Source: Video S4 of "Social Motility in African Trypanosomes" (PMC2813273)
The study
The authors place procyclic (tsetse midgut stage) Trypanosoma brucei, usually studied in suspension culture, on semisolid 0.4% agarose plates and film how the parasites behave over hours to days.

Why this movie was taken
It follows part of one community of parasites on the agarose at low magnification. The cells are presumably motile, with no knockdown mentioned; the exact line (29-13 or Antar 1) is not stated. Transmitted light, no fluorescent marker, single panel. The densely packed granular area is the parasite community. Captured with a 2.5x objective at room temperature, one frame per 10 min, for about 21.4 h (129 frames). There is no clock or scale bar in the frames; the scale bar length printed for Fig. S2 (1 cm) looks wrong for this field, so the scale is uncertain.

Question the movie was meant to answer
How do the position, shape and different edges of a parasite community on agarose change, if at all, over about a day?

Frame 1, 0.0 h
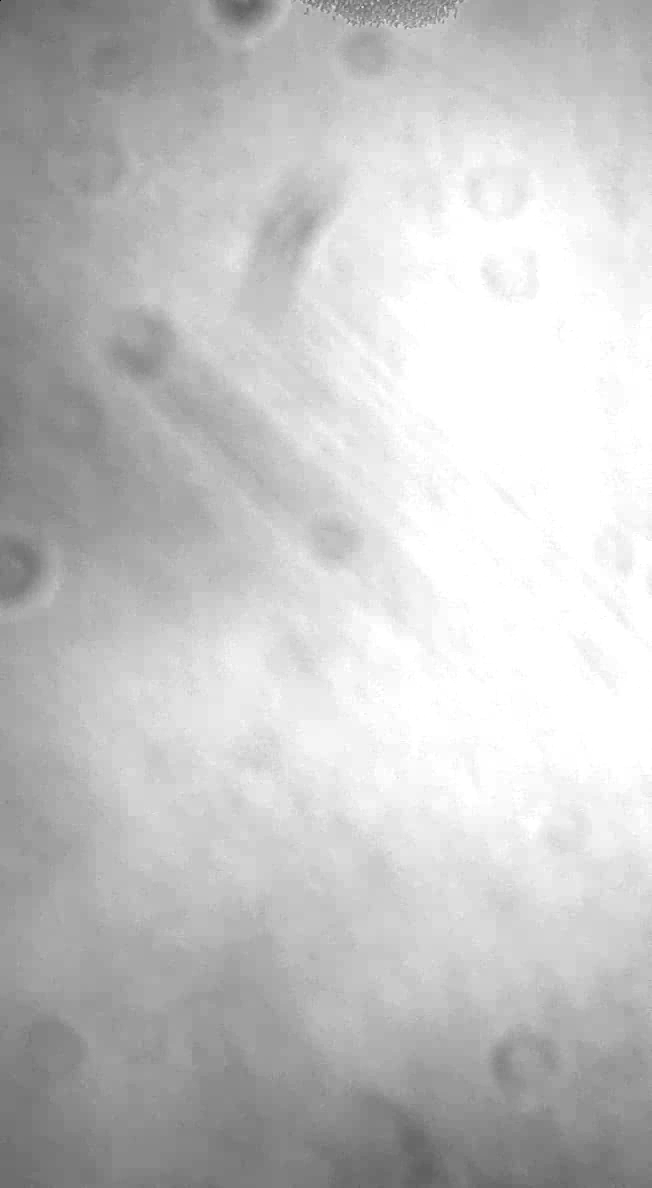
Procyclic *Trypanosoma brucei*, the tsetse midgut form, are crowded together in a community on agarose, and only the tip of that community has entered the field. Its dense, granular mass ends in a smooth, rounded front facing a long stretch of apparently unoccupied gel, where the streaks and rings are surface or optical features rather than parasites.

Each trypanosome is an elongated cell with a single flagellum attached along its body. Flagellar beating pulls the cell forward, flagellum tip leading. In suspension, parasites swim largely as individuals; on semisolid agarose, the cells are known to gather into groups that can move together and send out projections. A thin film of fluid probably lets them glide while holding them close to one another.

Two processes could therefore move this edge: division adding cells, which should be slow at room temperature, and collective, flagellum-driven migration. Growth alone would tend to push all free edges outward, whereas polarised migration would make one edge advance while others lag or retreat. The experiment tests this over about a day. Single parasites can just be made out along the margin, and only one or two lie slightly apart, beside the left edge; none scouts far ahead, so the cells seem to be staying with the group. A single frame cannot show whether the front is already advancing.

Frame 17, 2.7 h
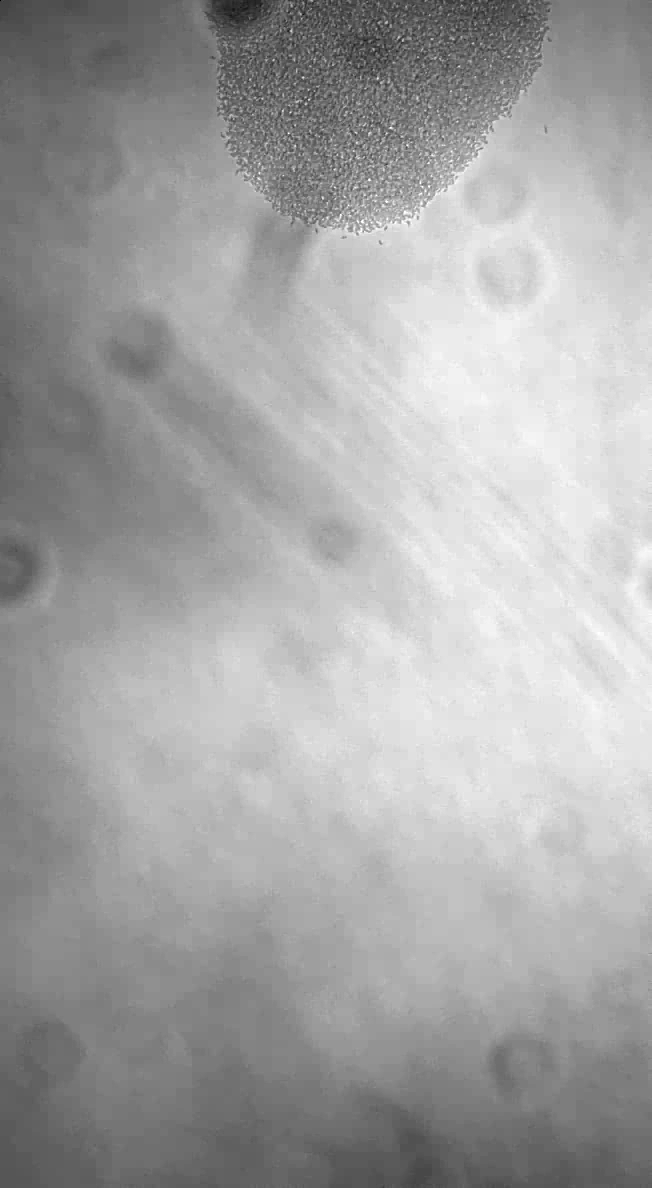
The community is advancing as a group. Its rounded front has moved steadily onto empty agarose, perhaps slowing slightly, and has covered about 24 cell lengths in 2.7 h. The trypanosomes stay tightly packed behind it and occupy about fourteen times more of the field, so cells must be entering from outside rather than simply spreading thinner. On similar plates procyclic cells are reported to double about once in 24 h [PMC4214818], so division alone cannot explain this pace. Flagellum-driven migration is the likelier main cause, though growth in the larger, unseen community could add some push. The tip keeps advancing while widening at the flanks tapers off, giving a blunt lobe and hinting at polarised movement; the rear edge remains out of view.

A few individual parasites sit just ahead of the tip or beside one flank. They have not gone far, so these few look more like short excursions than dispersal, perhaps limited by the surface fluid film.

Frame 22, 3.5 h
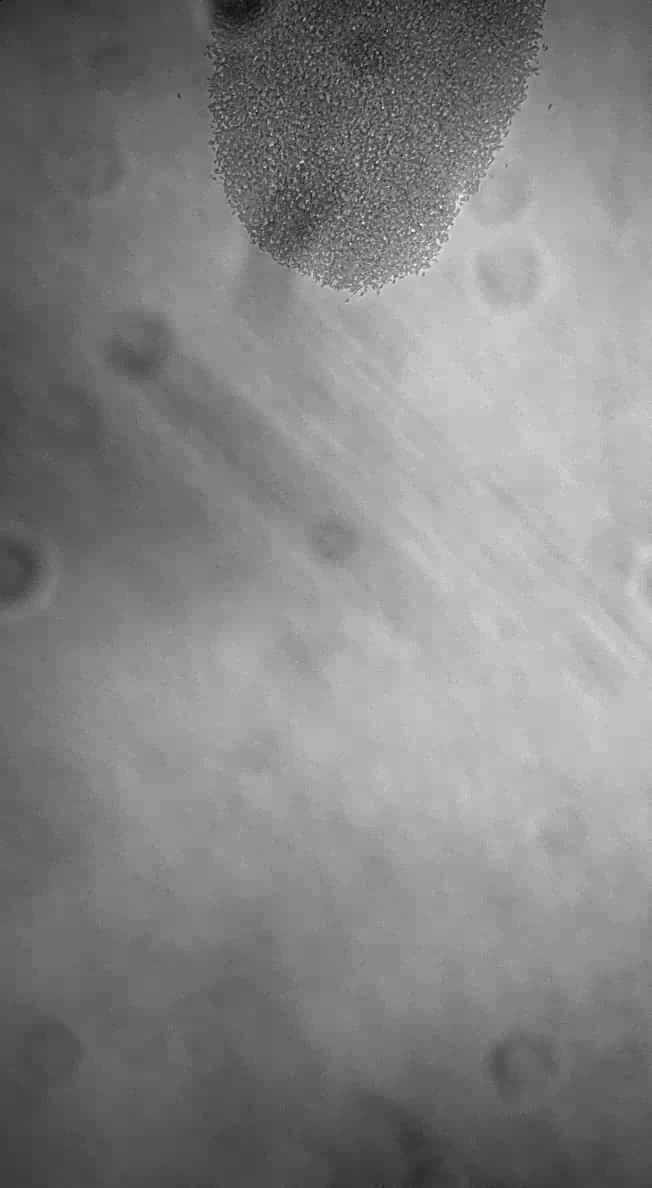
The trypanosomes are now extending the community mainly in one direction. The tip gains ground in every interval, while both flanks near the edge of the field barely shift, turning the broad lobe into a longer, narrower-ended projection. Simple outward growth should have widened it too, so this strengthens the case for polarised migration, although uneven fluid or gel could also channel cells forward. The parasites remain tightly packed, so cells are probably still being supplied from behind, though individual paths cannot be followed at 10 min per frame.

The few cells just ahead of the tip are soon passed by the front or rejoin it, and others appear ahead of the new margin, so the group remains cohesive. The dark patch near the front is a gel feature, not a cluster of cells: the same curved smear lay on the bare gel from the start, and it stays in place as parasites move over it.

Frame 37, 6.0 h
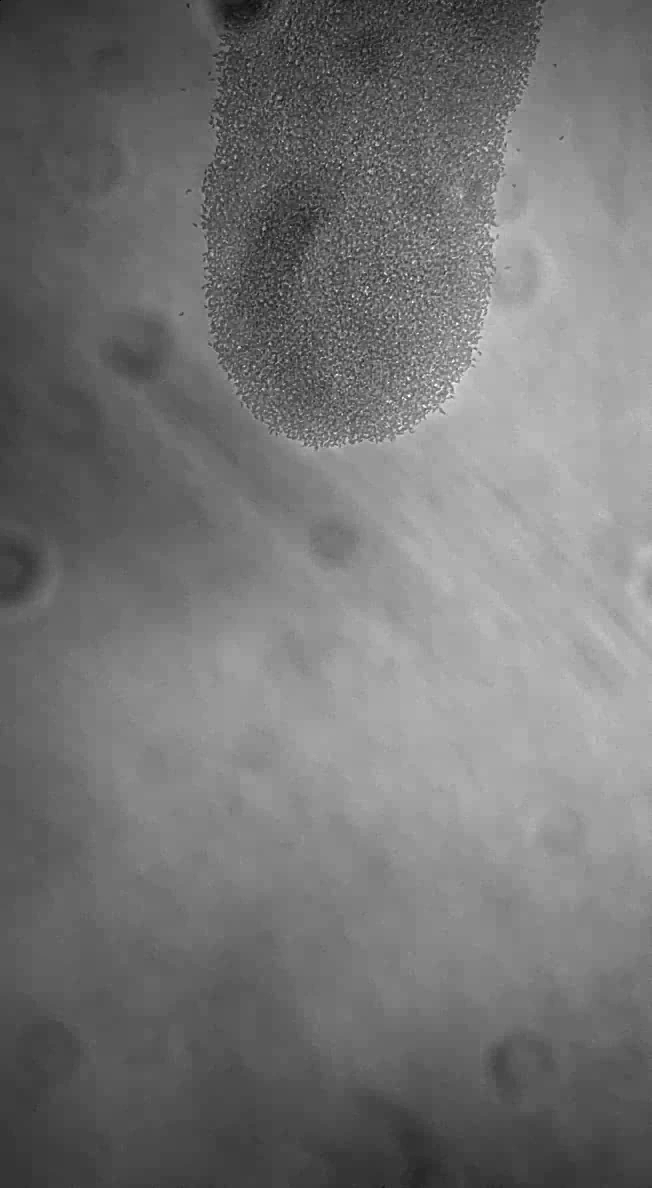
The trypanosomes keep migrating as a cohesive column. The tip advances at an even pace over these 2.5 h, about 7 cell lengths per hour, a little below the 8 or 9 of the earlier intervals. The flanks behind it have almost stopped, and the younger part near the tip fills out sideways only until it nearly matches the older width. The result is a blunt, nearly parallel-sided finger, its very end as broad again as at 2.7 h.

The cells show no obvious thinning as the column lengthens, so a steady supply from behind must match the advance. Flagellar motility probably drives it, while contact or shared surface fluid may restrain cells at the sides; these frames cannot separate those restraints.

Most isolated parasites now lie beside the flanks, few ahead of the tip, perhaps because the moving front soon overtakes those that venture forward.

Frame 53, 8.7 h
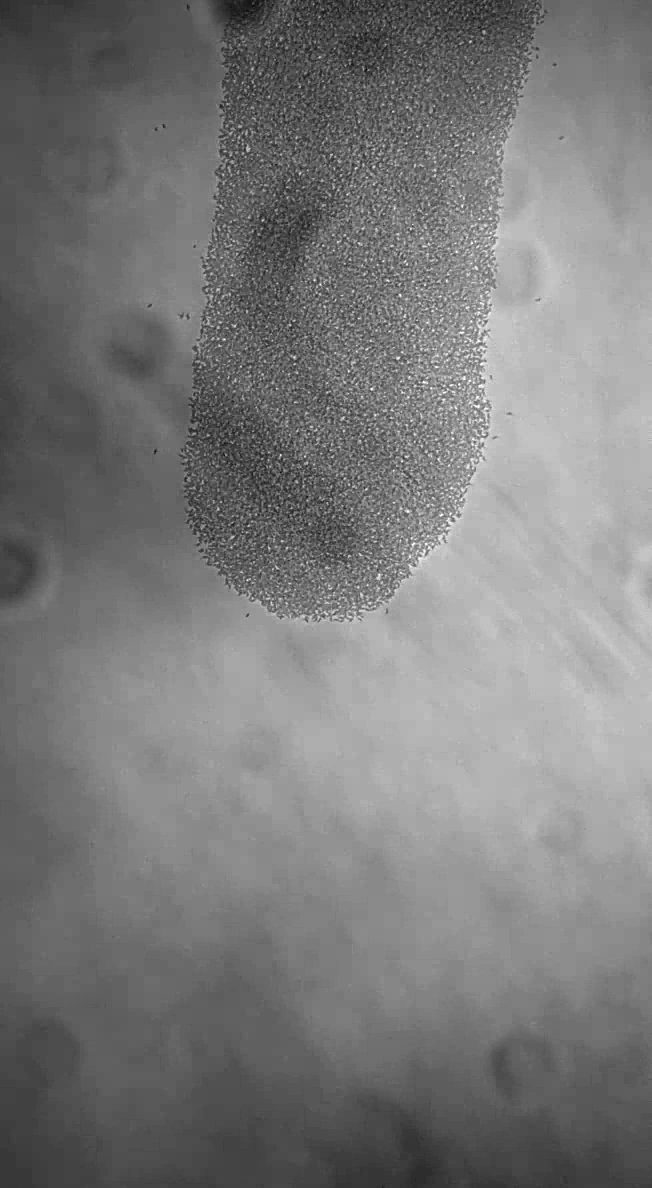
The trypanosomes keep driving the column forward at the same pace as in the previous interval, with no sign of tiring or of running short of cells: the tip advances in every interval while packing behind it stays dense. The sides behave differently. The right flank holds almost still, and the older left flank draws in slightly, by up to about a cell length, so the column is not swelling everywhere as growth alone would predict. Polarised migration with continued supply from behind fits better.

The leading end has shifted slightly leftward, bulging on that side with a sloping right shoulder. This happens where oblique streaks cross the gel, so uneven surface or fluid may be biasing the cells' path, though a spontaneous drift is also possible.

The newly darkened area within the column matches a band and spot visible on bare gel before the parasites arrived, so it too is background rather than pooled cells. Scattered parasites remain close to the flanks and front, so the group is still cohesive.

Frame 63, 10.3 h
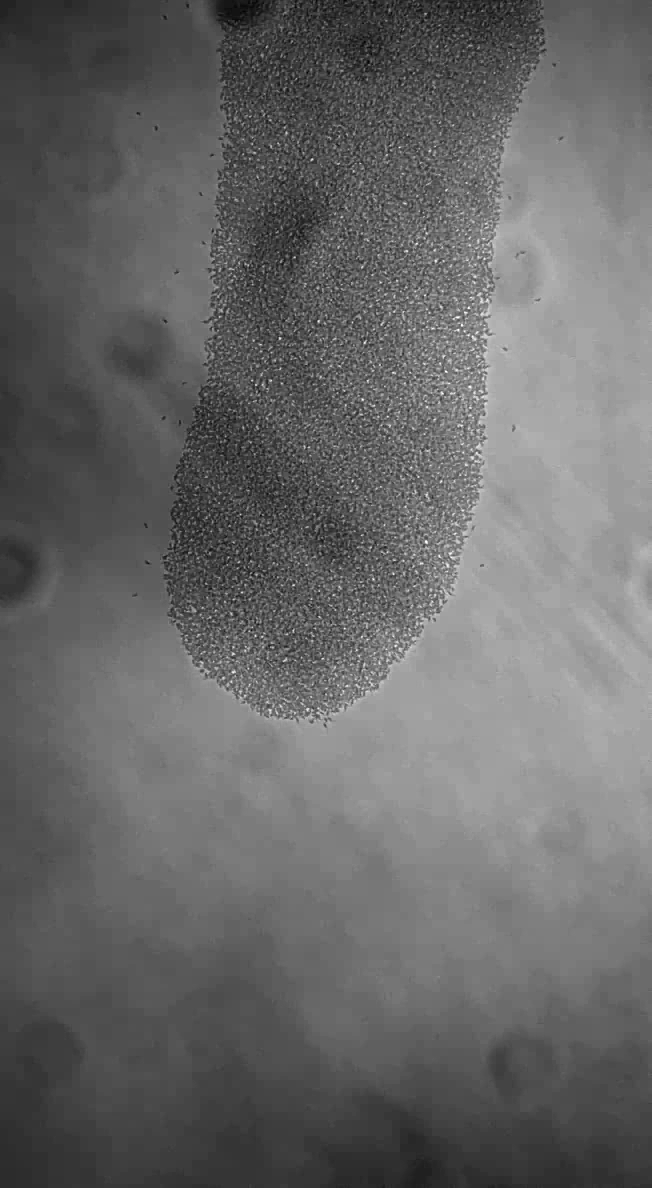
The trypanosomes keep extending the column at an almost unchanged pace, about a dozen cell lengths in 1.6 h. Single procyclic cells can swim a body length within seconds, and in later work on similar gels the speed of a projection did not depend directly on that of its single cells [PMC7987620], so flagellar speed is unlikely to limit the front. More likely, each step waits for crowded cells to push into dry gel and wet it, though the frames do not show fluid.

The column's sides now differ along their length. The older left flank has drawn in a little further, by at most about a cell length, while the left side nearer the tip has moved outward, so the column is slightly waisted behind a left-leaning head. The bend lies along an oblique band in the gel, which fits a local surface bias. So small a retreat may be no more than rearrangement at the margin, but it does show that cells are not being added at every edge.

Several lone parasites lie beside the retreating flank; they may be stragglers, but could equally have strayed. A small protrusion on the right shoulder was soon absorbed, so the margin remains cohesive.

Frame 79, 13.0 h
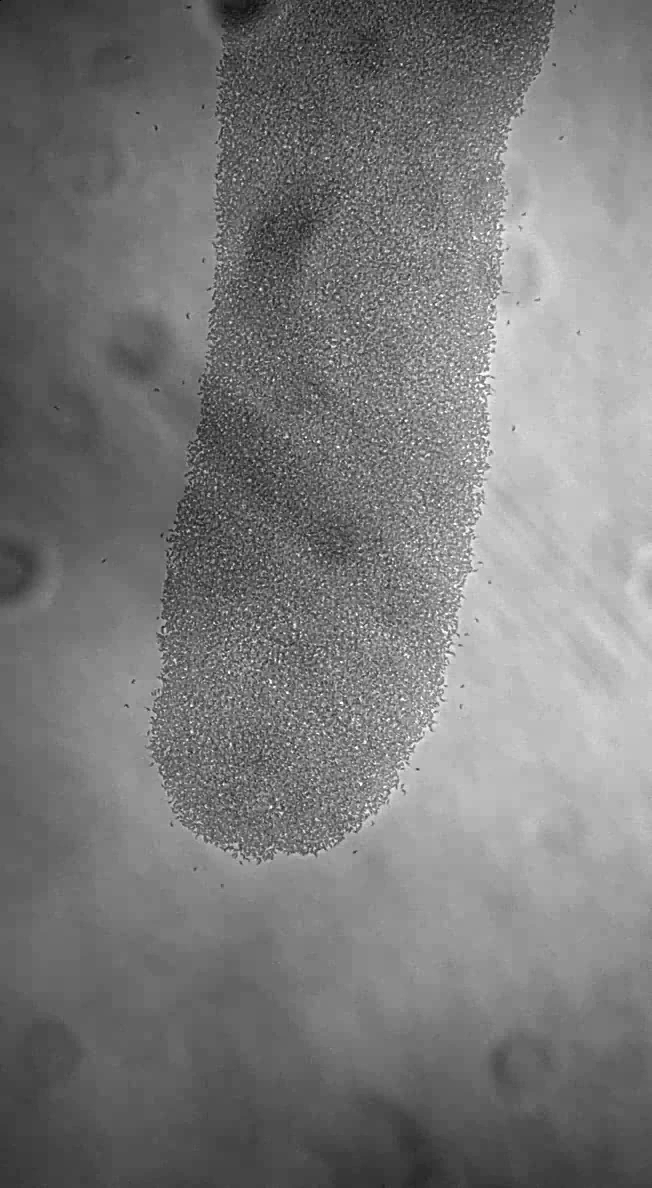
The trypanosomes keep migrating as one column, and the tip advances by another 16 or 17 cell lengths, but more slowly: about 6 cell lengths per hour, against 7 or more before. The visible community still enlarges by nearly a quarter in 2.7 h with no obvious thinning. One doubling a day, the rate reported on plates [PMC4214818], would add less than a tenth, so most of the new cells must still come from the unseen part of the community.

The older left flank has mostly stopped drawing in, although its middle still recedes by about half a cell length, and the right flank has crept outward by up to a cell length. Division or slow sideways spreading may add a little at the sides. Advance at the tip is still far greater than any sideways gain, which favours polarised migration.

The head keeps leaning left after the front has passed the oblique band, while parasites fill out the right shoulder across the streaks. The streaks are thus no firm barrier, and the column may be keeping a bend set earlier, though unseen unevenness could still steer it. More lone cells now sit beside the right shoulder, but close by, so the group remains cohesive.

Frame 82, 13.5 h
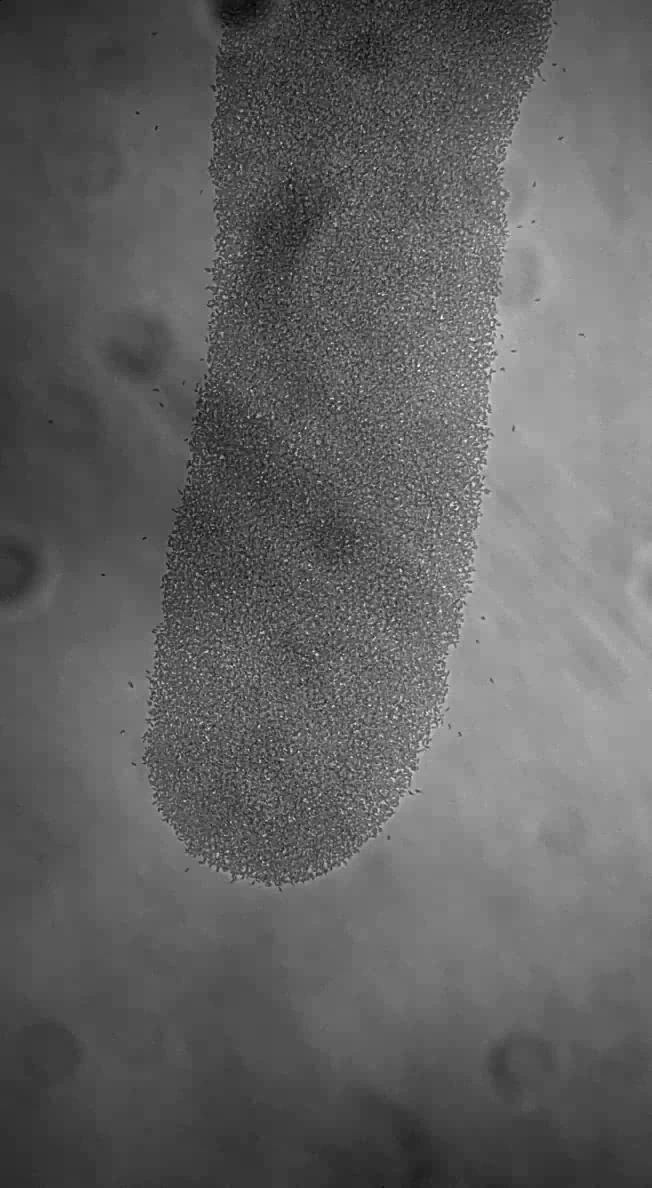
The trypanosomes keep driving the column forward at about the same pace, gaining roughly two or three cell lengths at the tip in half an hour with small gains in each interval. The front goes from slightly flattened and ragged to a smooth arc as parasites fill a shallow notch on the right shoulder within about 10 min. Cells at the margin can therefore rearrange quickly even though the group advances slowly. Shared surface fluid could round the edge off in this way, but crowding or cell contact could do the same.

Along the older flanks any outward shift is less than about a cell length, so the advance remains polarised. The column looks darker, but so does the bare gel, so this is not denser packing.

The two lone parasites ahead of the tip were overtaken or rejoined the group. Those beside the right shoulder change position between frames, so they are probably still motile, yet none strays far.

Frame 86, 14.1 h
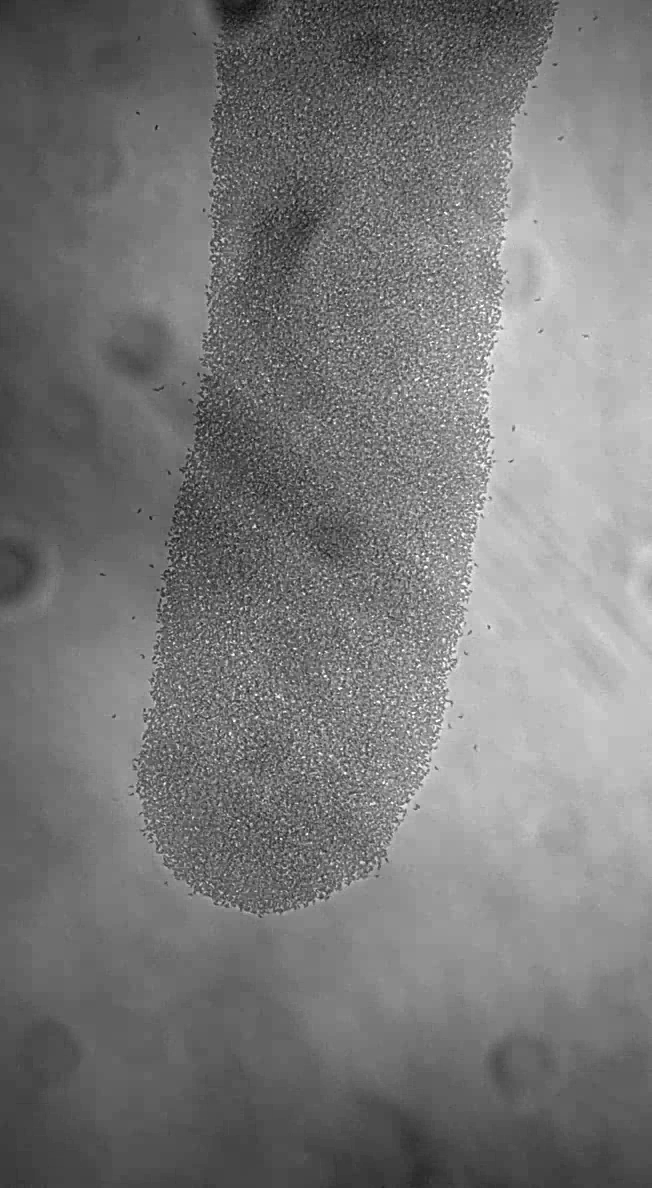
The trypanosomes keep pushing the column forward at much the same pace, about three cell lengths at the tip in 40 min. The head also bulges left by about a cell length, and parasites fill outward along the lower right shoulder. The older flanks shift by less than a cell length, so the advance stays polarised. The visible community grows by about 4%, roughly twice what one doubling a day would give, so supply from behind probably continues.

The smooth arc in my last note was temporary: the right shoulder becomes angular within 10 min, partly evens out, then shows a corner again. The margin probably advances as small groups of cells break onto fresh gel and neighbours catch up, so any rounding force from surface fluid is weak or slow.

Lone cells near the right shoulder shift between frames, but several specks farther out beside the older flanks stay put throughout. They are probably parasites rather than debris: they are cell-sized, none was on the gel when the column arrived, and some were seen shifting before they stopped. They may be stranded on drier gel, which would fit movement depending on the group's fluid, or they may have died.

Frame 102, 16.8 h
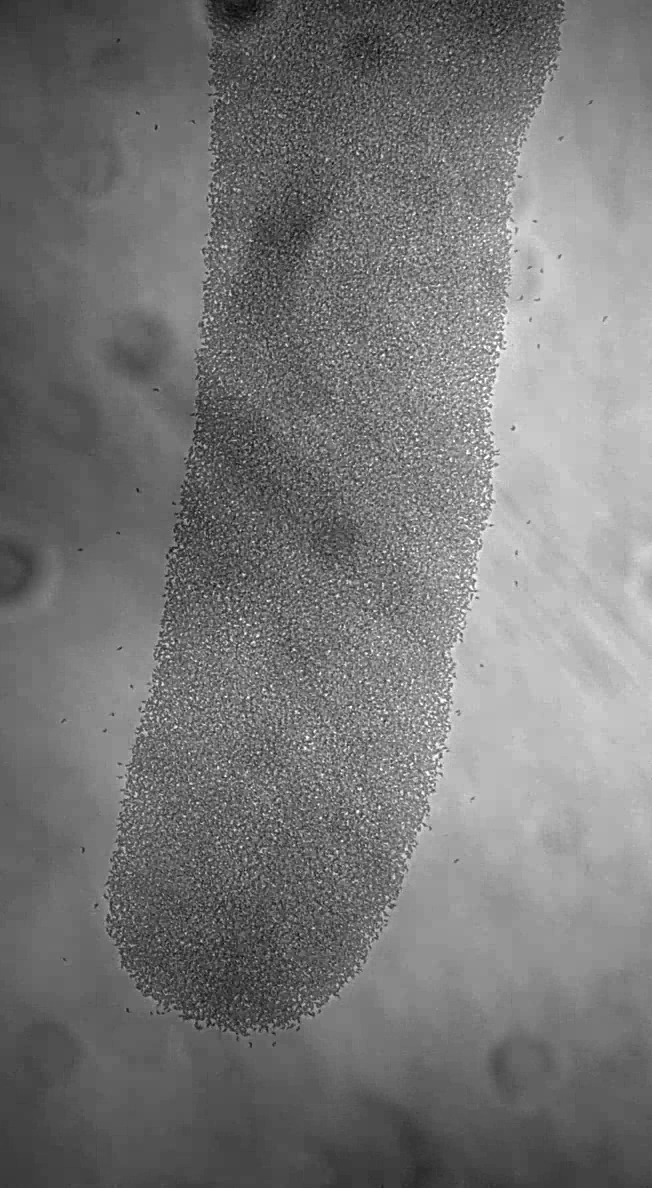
The trypanosomes keep feeding the column forward, the tip gaining about 15 cell lengths in 2.7 h. That is 5 or 6 cell lengths per hour, steady since 13.0 h but well below the 8 or so of the first 6 h. Dense packing is maintained over a community enlarged by about 17%, twice what one doubling a day would supply, so cells are probably still arriving from behind. The head also moves left by about four cell lengths, leaving a long sloping right shoulder. This lean now extends well past the oblique band, so that band is unlikely to be steering it directly; persistent collective direction or unseen gel unevenness could do so.

Along the older sides, the left flank creeps outward by at most about a cell length and the right by one to one and a half, which division or slow spreading could explain. Growth may add some push, but cannot easily account for such one-sided advance.

More lone parasites appear beside the older right flank, some several cell lengths out, so cells probably leave the sides as well as the front; this remains minor and the group cohesive. One of them, nearly ten cell lengths from the flank, sat still for about two hours and then moved some three cell lengths farther out, so a motionless cell need not be dead or permanently stuck. Several specks beside the left flank have still not moved. The darkening head has reached darker gel, so it need not mean crowding.

